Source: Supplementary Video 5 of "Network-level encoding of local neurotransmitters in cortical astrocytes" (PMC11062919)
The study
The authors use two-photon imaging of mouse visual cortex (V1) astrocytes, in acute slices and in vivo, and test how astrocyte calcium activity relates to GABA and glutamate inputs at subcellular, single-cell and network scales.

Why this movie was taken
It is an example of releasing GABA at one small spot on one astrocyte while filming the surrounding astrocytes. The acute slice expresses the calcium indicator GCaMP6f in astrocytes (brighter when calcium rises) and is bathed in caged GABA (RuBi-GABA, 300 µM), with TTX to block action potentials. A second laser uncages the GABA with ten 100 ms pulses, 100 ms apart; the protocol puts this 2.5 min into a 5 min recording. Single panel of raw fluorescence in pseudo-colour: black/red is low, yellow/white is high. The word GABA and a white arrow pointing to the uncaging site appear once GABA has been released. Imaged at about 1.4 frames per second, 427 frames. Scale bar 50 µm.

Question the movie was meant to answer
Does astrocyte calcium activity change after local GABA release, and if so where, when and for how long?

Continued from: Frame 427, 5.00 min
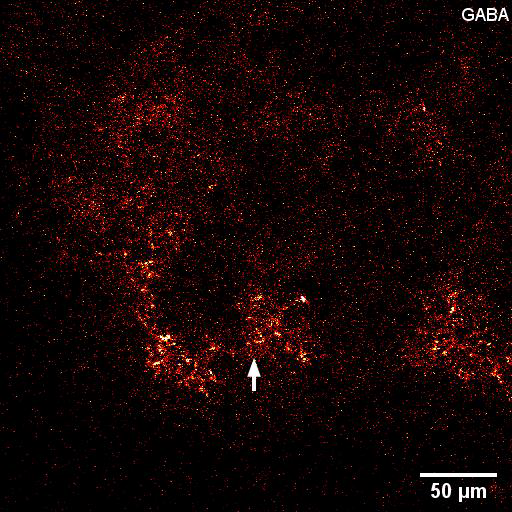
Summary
Cortical astrocytes in this slice signal through small, local calcium events in their processes, probably released largely from the ER. Before GABA (0 to 2.5 min), such events arise spontaneously, lasting from about 5 s to more than 40 s and often reusing the same sites; sites within about 15 µm of the later release point were firing seconds before the pulses. At 2.54 min, just after uncaging, the targeted cell shows no flash at the arrow.

About 20 s after release, near 2.82 min, the targeted astrocyte lights its central branch and then its lower-right edge, 27 to 33 µm from the arrow. From about 3.0 min its lit area is roughly five times the baseline average and stays high. Sites along its left edge follow near 3.3, its release-side border near 3.66, and from about 4.1 a stretch 10 to 15 µm from the arrow stays lit to the end. Neighbours show scattered domains with their own timing: a flare in the facing process of the lower-left cell at 4.28, and a long strand above that cell still rising at 5.00. A lag of tens of seconds and long persistence would fit GABA-B signalling driving repeated store release, as the PLC/IP3 pathway and stores do in prefrontal astrocytes (PMC12257579). The movie does not identify the receptor, and GABA uptake can also raise astrocyte calcium (PMC5133667).

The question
The movie answers partly. Calcium activity rises in the targeted astrocyte after GABA release, building over roughly 20 to 40 s from a flat baseline and continuing, unevenly, until recording ends 2.5 min later, so its full duration is unknown. It starts away from the release point and only later includes processes beside it. In a companion recording of another astrocyte, the GABA response instead began at the release site within about 4 s. Beyond the targeted cell, the clearest change is in the territory above the strand, 100 µm or more away, flat before release, raised from about 2.5 to 4.2 min and then nearly back. The right-hand astrocyte rises modestly. The lower-left astrocyte was already climbing before GABA, and most of its later increase follows that trend. The upper-left and upper-right territories do not change, and the left-hand one declines. Comparing 0.00 and 2.54 with 3.39, 3.62, 4.28 and 5.00 min shows this best. Without repeats, receptor block or a laser-only control, causation is unproven.

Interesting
1. The targeted astrocyte responds first at its central branch and lower-right edge, about 30 µm from the arrow and partly active before GABA, and its main activity later shifts toward the release side. Existing excitable domains, perhaps rich in ER or IP3 receptors, may set where it responds. Moderately sure; move the uncaging spot around one cell and repeat in IP3R2-deficient astrocytes.

2. Distant cells engage selectively, and no front links them. A spot 95 µm away stays lit almost without a break for about 75 s after 3.19 min, having shown only a brief flash before GABA. Selective gap-junction coupling could raise release probability in some neighbours, but independent drift is possible, as the lower-left cell's early rise shows. Low to moderate confidence; trace coupling with dye, delete connexin 43 and 30, and compare with laser-only controls.

3. The strand above the lower-left astrocyte repeatedly activates over about 45 µm (near 4.14, 4.40 and 5.00 min), sometimes together and sometimes from below upward. It could be one process with several recovering release sites. Low confidence; label single cells, image faster in volume, and add an ER calcium sensor.

